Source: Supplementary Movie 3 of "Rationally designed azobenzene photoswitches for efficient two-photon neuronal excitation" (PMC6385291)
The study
The authors make photoswitchable ligands that are tethered to an engineered glutamate receptor channel (GluK2-L439C, "LiGluR"), and compare one-photon (violet) and two-photon (near-infrared) light for controlling it in cultured cells, brain slices and worms.

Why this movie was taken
It belongs to the brain slice experiments. It films a rat hippocampal neuron in an organotypic slice, transfected with GluK2-L439C-eGFP and the red calcium sensor RCaMP2 (brighter when calcium rises), after incubation with MAG, the first-generation photoswitch. Only the calcium signal appears to be shown, in what looks like a false-colour intensity scale (black and blue low, orange and white high). During the recording the field is scanned with 405 nm (one-photon) and 780 nm (two-photon) light, intended to open the channels, and with 514 nm light, intended to close them. The methods give one image every 4 s, illumination periods of 1 min and imaging periods of 1.5 min between them. The frames shown carry no clock, stimulus label or scale bar.

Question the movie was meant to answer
Does the neuron's calcium signal change with each kind of illumination, and how do any changes compare in size and duration?

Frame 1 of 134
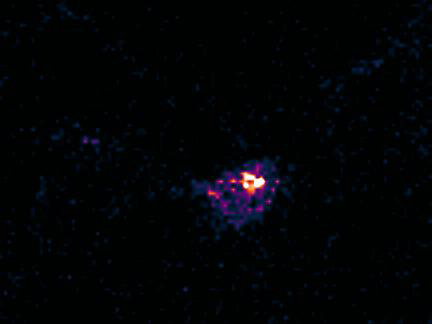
The neuron sits at low resting calcium: RCaMP2 is dim through most of the cell body, and its processes barely rise above background. One compact spot within the soma is already at the top of the scale. It is probably accumulated sensor, perhaps in lysosomes, rather than a calcium hotspot, and later frames can test this by whether it changes with the rest of the cell. The faint extension on one side of the soma may be the base of a dendrite, and the weak specks farther away could be neurites or noise.

In this neuron, MAG should be bound to the introduced cysteine of GluK2, beside the glutamate-binding pocket. From earlier work, trans-MAG holds its glutamate out of the pocket, while violet light makes the cis form, which docks it and opens the channel. Cation entry depolarises the membrane, so calcium can enter through voltage-gated channels as well as LiGluR itself. Cis-MAG lasts tens of minutes in the dark, but light above about 480 nm returns it to trans (PMC4735401). This cell is not in the dark between stimuli: RCaMP2 is imaged at 488 nm, so each image may close some receptors. Desensitisation and pumping could also lower calcium before 514 nm arrives. Two-photon excitation at 780 nm isomerises MAG only near the focal plane, so it may recruit fewer receptors. The dim soma is the baseline for comparing both.

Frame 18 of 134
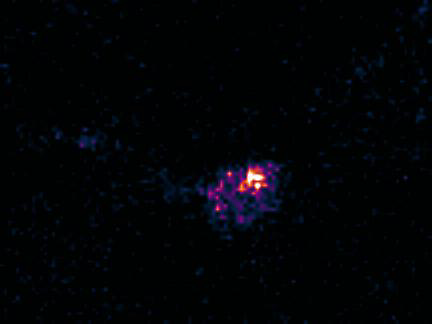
The neuron stays at rest: RCaMP2 in the soma only flickers around its starting level, with no lasting rise. If the movie keeps every image at 4 s intervals, this is roughly a minute of stable baseline. That fits trans-MAG leaving LiGluR shut, with pumps and exchangers balancing a small calcium leak. Without a stimulus label, though, these frames cannot show whether activating light has been applied yet. Single spikes could also fall between images, so only sustained or large calcium rises can be ruled out.

The saturated spot keeps its place in the soma, and only its outline fluctuates. Such persistence suits accumulated sensor better than a calcium transient, but the real test must wait until the rest of the cell responds. Faint signal keeps returning along the line from the side of the soma to the distant speck, so that speck is probably part of a neurite rather than noise.

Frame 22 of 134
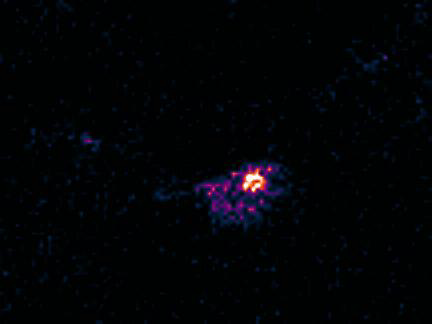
The neuron is still at rest. RCaMP2 in the soma flickers from image to image without a sustained rise, and the processes brighten no more than the cell body does, so there is no sign of enough LiGluR opening to load the cell with calcium. At 4 s per image, this brings the quiet stretch to almost 1.5 min, the length of one imaging period in the methods. If the movie begins with such a period, the first illumination is probably close, and this is the baseline to judge it against.

The side of the soma now tapers more clearly into the faint process, which supports a dendrite base there. With no matching rise elsewhere, a slight focus shift or noise explains this better than local calcium entry. Faint specks also recur along a diagonal on the opposite side, perhaps a second neurite, though no link to the soma is visible.

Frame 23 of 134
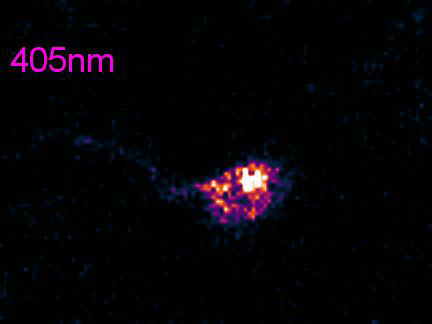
The neuron's calcium has risen abruptly, most likely because violet light has opened LiGluR. As the 405 nm label appears, RCaMP2 brightens across the whole soma in a single image, to nearly twice its resting display level and far beyond its earlier flicker. Probably cis-MAG has docked its glutamate, and the resulting depolarisation adds entry through voltage-gated channels. One bright image cannot yet show whether the rise will last.

The proximal dendrite rises in the same image, to about twice its own resting level, so entry is not confined to the cell body. A spreading depolarisation, LiGluR in the dendritic membrane, or diffusion from the soma over the few seconds between images could each explain that. The process now forms a nearly continuous path to the distant speck, which supports a neurite, but the speck itself does not brighten, so no distal rise is shown. The saturated spot has broadened too; added cytosolic signal could do this, so its nature stays open.

Mapple-based red sensors, R-CaMP2 among them, can brighten briefly under blue light without calcium (PMC4846379), and their parent R-GECO1 does so at 405 nm too (PMC3586699). A rise that outlasts the light and falls with 514 nm would favour LiGluR.

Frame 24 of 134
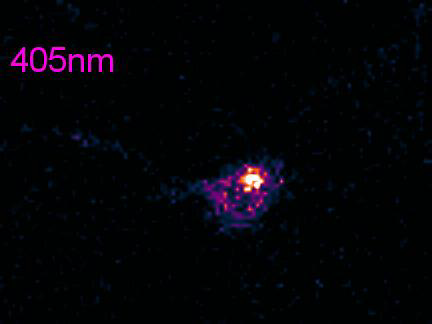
The neuron has not held its calcium rise. One image later, nominally 4 s, with the 405 nm label still on, RCaMP2 has dimmed across most of the soma, to slightly above rest.

If the rise was calcium, a brief burst of firing probably let calcium in through voltage-gated channels, and pumps, exchangers and buffers then lowered it. LiGluR desensitisation could also cut entry, since GluK2 desensitises within milliseconds of agonist binding unless this is blocked. The 488 nm imaging light may also have returned some MAG to trans. A violet-light effect on the sensor remains possible, and one image cannot decide. Either way, a sustained load from long-lived cis-MAG is not yet shown.

The saturated spot shrinks as the soma dims but keeps its bright core, which suits accumulated sensor overlaid by changing cytosolic signal. The proximal dendrite falls back with the soma, almost to its resting level, so the two share the same brief rise and there is no sign of a delayed dendritic wave.

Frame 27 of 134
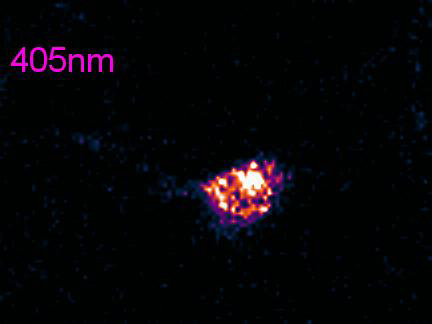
The neuron is now building up calcium again while the 405 nm label stays on. RCaMP2 recovers partly over the two images after the dip, at first most visibly toward the dendrite side. It then climbs across the whole soma to about two and a half times its resting display level, the highest so far, nominally 12 s after the dip. The dip therefore looks like a pause or fluctuation early in the response rather than its end.

A build-up over several images suggests that entry is outpacing pumps and exchangers. Probably cis-MAG keeps enough LiGluR active to depolarise the cell, with repeated firing bringing in calcium through voltage-gated channels. This makes near-complete receptor desensitisation less likely. A violet-light effect on the sensor could also grow with exposure, so decay after the light, or with 514 nm, remains the key test.

The proximal dendrite rises with the soma, to more than one and a half times its resting level, but less than in the first violet image. The distal neurite does not rise, though weak sensor signal there could hide a change. The persistent spot merges with newly saturated areas and can no longer be judged separately.

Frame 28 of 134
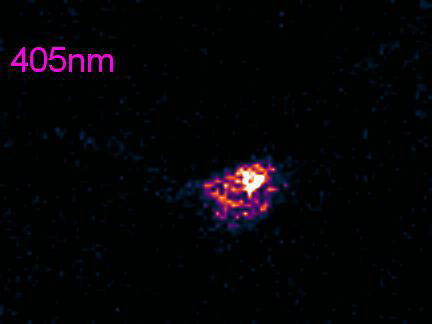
The neuron's calcium rise has partly reversed under 405 nm. RCaMP2 falls across most of the soma in a single image, nominally 4 s, though the cell is still clearly brighter than at rest. The build-up therefore did not hold: the soma has now brightened and dimmed twice while the label stays on.

Such swings would suit intermittent firing on top of a modest LiGluR-driven depolarisation. Each burst would admit calcium through voltage-gated channels, and pumps, exchangers and buffers would lower it between bursts. At one image per 4 s the bursts themselves are not resolved, though the swings far exceed the flicker at rest. A violet effect on the sensor that simply grew with exposure fits this fall less well, but is not excluded.

The saturated spot stands apart again as the surrounding soma dims, which favours accumulated sensor. The proximal dendrite also dims but stays a little above rest, while the distal neurite shows no rise.

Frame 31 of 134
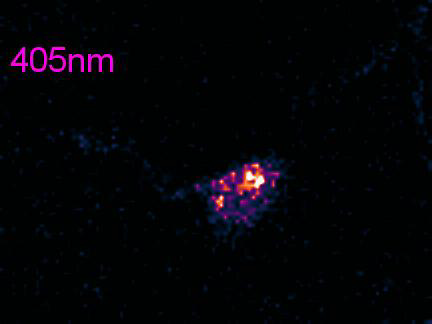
The neuron's calcium is settling to a lower level while the 405 nm label stays on. RCaMP2 dims further across the soma in the first image after the last note. It then recovers only slightly and slips back to roughly a quarter above its resting display level, well below the earlier peaks, so the early swings have not been followed by another large rise, about 30 s into the light at the nominal rate.

Pumps and exchangers are probably now matching or outpacing entry. LiGluR desensitisation, inactivation of voltage-gated calcium channels or less firing could each have cut that entry, and calcium alone cannot separate them. The earlier argument against strong desensitisation is therefore weaker. A lasting violet brightening of the sensor also fits poorly, although bleaching could add to the dimming.

If calcium nears rest before the light ends, a further fall at 514 nm will be hard to detect. The compact spot stays bright as the soma dims, again favouring accumulated sensor. The proximal dendrite has come down with the soma, close to its own resting level.

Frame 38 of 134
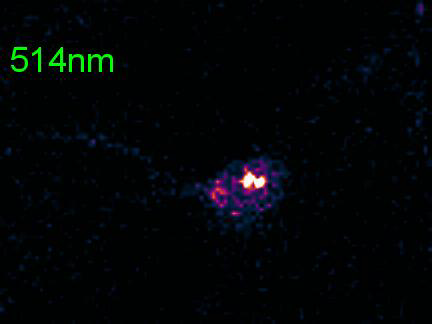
The neuron has spent the rest of the violet period at a modestly raised calcium level, drifting down to rest. RCaMP2 in the soma flickers below its early peaks, with no new large rise, and touches its resting range once before the last 405 nm images. The proximal dendrite is also above rest in several of these images, so it shares the weak late phase. That label lasted about 15 images, which matches the 1 min illumination at 4 s per image.

The 514 nm light should now return MAG to trans and pull its glutamate from the LiGluR pocket, letting the membrane repolarise and voltage-gated calcium channels close. The first image under it shows the soma back within its resting range, only a small step below the last violet image, so it continues the existing decline and cannot yet be credited to channel closure. Most of the fall came while violet light was still on, probably through reduced entry or firing against continued pumping, though bleaching may contribute.

The saturated spot stays fully bright, as two adjoining bodies, while the surrounding cytosol dims. This strengthens the case for accumulated sensor, perhaps in lysosomes.

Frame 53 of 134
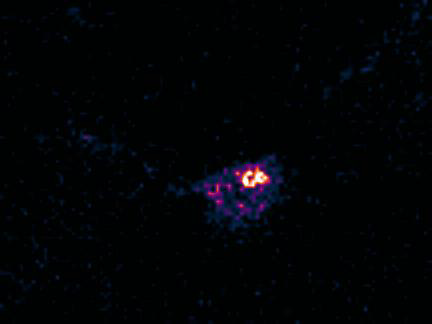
The neuron has stayed near its resting calcium level through the whole 514 nm period, and the label is now gone. RCaMP2 in the soma only flickers around the level it had before violet light, and no drop marks the minute of light. MAG has probably been returned to trans and LiGluR shut, but calcium had already fallen so far under violet light that closure left little to see. The decay under 514 nm that I proposed as the key test therefore cannot separate LiGluR from a violet effect on the sensor.

The first unlabelled image shows no rebound, as expected if trans-MAG, the dark-stable form, keeps the channels closed. Because the soma has returned to its pre-light level rather than below it, violet light has left no visible bleaching, and this level is a fair baseline for the next stimulus.

The twin bright bodies persist, still consistent with accumulated sensor. The faint process and the opposite diagonal keep reappearing along the same paths, which supports real neurites, without a calcium change in either.

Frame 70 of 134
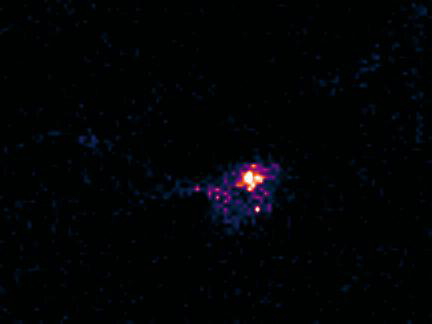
The neuron remains at resting calcium in the unlabelled stretch after 514 nm. RCaMP2 in the soma only flickers, with neither a rebound nor a further steady decline over about 68 s at the nominal rate. This fits MAG staying in its dark-stable trans form, with LiGluR shut and calcium extrusion balancing leak. It also suggests that imaging alone bleaches the sensor little, although bleaching during the violet period is not ruled out.

Small bright points appear in different parts of the soma, including one far from the persistent bodies in the latest image. They do not persist or spread, so noise is likelier than local calcium release. The twin bodies fluctuate in outline and brightness, once breaking into smaller patches, but keep their place while the cell is quiet, still consistent with accumulated sensor. The neurites remain faint. This steady level is a usable baseline for the next stimulus.

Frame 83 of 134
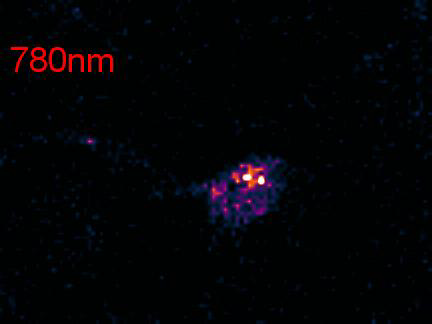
The neuron is still at resting calcium as 780 nm illumination begins. RCaMP2 in the soma stays within the flicker of the preceding unlabelled images, whereas the 405 nm label came with a cell-wide brightening in its first image. Two-photon light has therefore not yet produced a comparable rise.

A slower start would make sense. Two-photon excitation probably converts only the MAG in a thin slice of membrane, and inefficiently, so few LiGluR channels may open per scan. Cis-MAG could build up over repeated scans until the current depolarises the cell enough to recruit voltage-gated calcium channels, but the 488 nm light used to image RCaMP2 between scans would return some of it to trans. One labelled image cannot tell a delayed response from none.

A point in the distal neurite is slightly brighter, but similar points appeared there before the label, so noise is likelier than dendritic calcium entry. The twin bodies persist in the quiet soma, and the stable baseline suggests little bleaching from imaging.

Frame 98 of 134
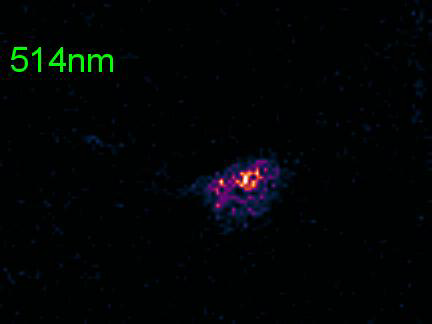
The neuron has stayed near resting calcium through the 780 nm period, so two-photon light has produced no rise like the one under violet. RCaMP2 flickers across most of the soma without a shared increase or a slow build-up, and neither the proximal dendrite, which rose under violet, nor the distal neurite brightens. If cis-MAG accumulated over repeated scans, it did not do so enough to recruit a detectable calcium rise. Probably MAG absorbs near-infrared photon pairs poorly, is converted only in a thin slice of membrane, and is partly returned to trans by the 488 nm imaging light. Calcium does not report channel opening directly, so small LiGluR currents are still possible. Lasting desensitisation or lost responsiveness after the violet trial could also contribute; a second violet response would argue against both.

The persistent bodies fluctuate strongly during 780 nm, broad in a few images but on average smaller and dimmer than before it, and dimmest in the current image, now under 514 nm. Because the surrounding cytosol does not follow, this is not evidence for calcium entry and channel closure. A focus change, or bleaching of the densely packed sensor, is likelier.

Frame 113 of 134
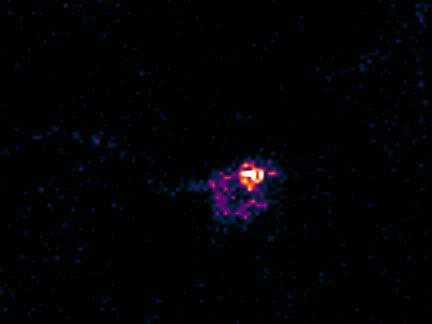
The neuron stays near resting calcium through the 514 nm minute and into the first image without a label. RCaMP2 in the soma shows no shared fall; it sits a few percent above its earlier level, the opposite of what channel closure would do and small enough for a slow shift in position or focus. With no detectable calcium load after 780 nm, returning MAG to trans and closing any open LiGluR had little to reverse. This fits weak two-photon activation, but closure of a few channels would be lost in the noise.

The persistent bodies stay dimmer than before 780 nm for most of the 514 nm minute and recover only toward its end. The cytosol does not dim with them, so their dimness does not report falling calcium; a focus shift or slow recovery of the sensor would suit it better. A dimmer area inside the soma recurs in several images, perhaps the nucleus, since R-CaMP2 is largely kept out of it (PMC4846379). Points along the distal neurite come and go on the same path, which supports a real process without a calcium wave.

The remaining images cover about one imaging period at the nominal rate, so a second violet trial may not follow. Desensitisation or lost responsiveness would then remain possible contributors to the failed 780 nm response.

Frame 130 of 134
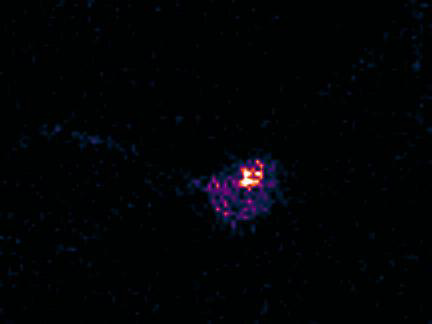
The neuron remains at resting calcium to nearly the end of the recording. RCaMP2 in the soma shows no shared rise or decline over about 68 s at the nominal rate, as expected if MAG rests in trans and LiGluR stays shut. Brighter patches on the dendrite side of the soma shift between images without spreading into the process, so noise is likelier than local calcium release. The persistent bodies are back near their earlier size and brightness while the cytosol is quiet, again unlike a calcium signal.

In this cell, violet light came with a fluctuating rise in soma and proximal dendrite that largely subsided before the light ended, whereas 780 nm brought no clear rise. The persistent resting signal makes wholesale sensor loss an unlikely reason for that failure. Weak two-photon isomerisation of MAG is probable, but with only four images left for a second violet trial, lost responsiveness cannot be excluded, nor a violet effect on the sensor.

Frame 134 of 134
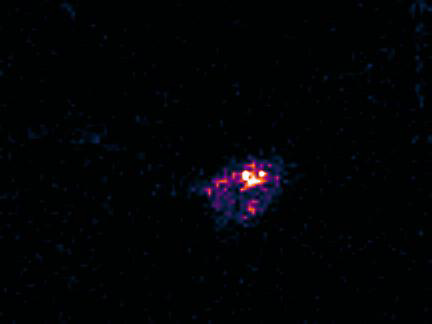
The neuron ends the recording at resting calcium. RCaMP2 flickers in the soma without a shared rise, isolated points last only one image, and the dendrite base and distal neurite stay faint. This is what LiGluR held shut by trans-MAG should look like. The bright bodies persist through these images as two or three adjoining pieces, still consistent with accumulated sensor.

No second violet trial came, so the recording cannot show whether the cell could still respond when 780 nm failed. For this one neuron, violet light came with a fluctuating somatic rise that mostly subsided within its minute, while 780 nm brought none above the flicker. Inefficient two-photon isomerisation of MAG, limited to a thin slice of membrane, remains the likeliest reason. Reversing the order of the two lights would test lost responsiveness, and a neuron with sensor but no MAG would test a direct violet effect on RCaMP2.

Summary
MAG hangs a glutamate on a light-sensitive arm beside the LiGluR binding pocket. From earlier work, violet light bends MAG to the cis form, which opens the channel and lasts tens of minutes in the dark; light above about 480 nm returns it to trans (PMC4735401). Cation entry should depolarise the neuron and let calcium in, which RCaMP2 reports.

At a nominal 4 s per image, the neuron rested for about 88 s (frames 1–22). Under 405 nm (frames 23–37, about 88–148 s), somatic RCaMP2 rose at once to nearly twice its resting display level. It dipped, peaked at about two and a half times rest in frame 27, and largely subsided before the light ended. The proximal dendrite rose with it; the distal neurite did not. The 514 nm minute (frames 38–52) brought no distinct drop, and the cell stayed at rest without light until about 328 s. Under 780 nm (frames 83–97, about 328–388 s) neither soma nor dendrite rose above its flicker. No response followed through the second 514 nm period (frames 98–112) or to the end, about 532 s.

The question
The movie answers partly. Violet light came with a clear, short rise, peaking in frames 23 and 27, lasting tens of seconds and gone by frame 38. The display scale is not calibrated, so these ratios are not true fluorescence changes. Two-photon light brought no detectable rise (frames 83–97). Neither 514 nm period visibly lowered calcium, because little was left to lower. MAG therefore probably responds poorly to 780 nm here, but calcium does not report channel opening directly.

Two companion movies help. In a neuron with another switch, MAG2P_Fslow, the first two violet images brought no brightening, and the large rise came later and tailed off into the 514 nm period. A direct violet effect on RCaMP2 is thus an unlikely cause here, though R-CaMP2 does photoswitch under blue light (PMC4846379). That cell also answered 780 nm strongly after a violet trial, so this order need not silence a neuron. In HEK cells with MAG, 780 nm gave only small rises in several cells, but the second violet response was also much weaker than the first. Lost responsiveness therefore stays open, with one neuron and one trial per light.

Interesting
First, calcium swung and then fell while violet light stayed on (frames 23–35). The swings far exceed resting flicker, so I am fairly sure of both. Intermittent firing followed by LiGluR desensitisation, calcium-channel inactivation or reduced firing could explain them. The 488 nm light used for imaging may also return cis-MAG to trans between violet scans. Recording voltage during violet light, with and without 488 nm imaging, and with concanavalin A to limit desensitisation, would separate these.

Second, the proximal dendrite rose in the same image as the soma (frame 23), proportionally about as much, but the distal neurite did not. Depolarisation may have reached the dendrite, or calcium may have diffused from the soma. I am confident of the proximal rise, but the distal signal is too weak for its silence to mean much. Faster, brighter dendritic imaging, with and without blockers of voltage-gated calcium channels, would help.

Third, two or three bright bodies persisted in the soma and became dimmer around 780 nm (frames 83–112) while the cytosol did not, recovering later. A related mapple-based sensor accumulates in lysosomes (PMC4846379), and these bodies may be the same, which could distort whole-soma measurements. I am fairly sure they do not follow calcium, but unsure of their identity or why they dimmed. A lysosomal marker and a focus series would test that.

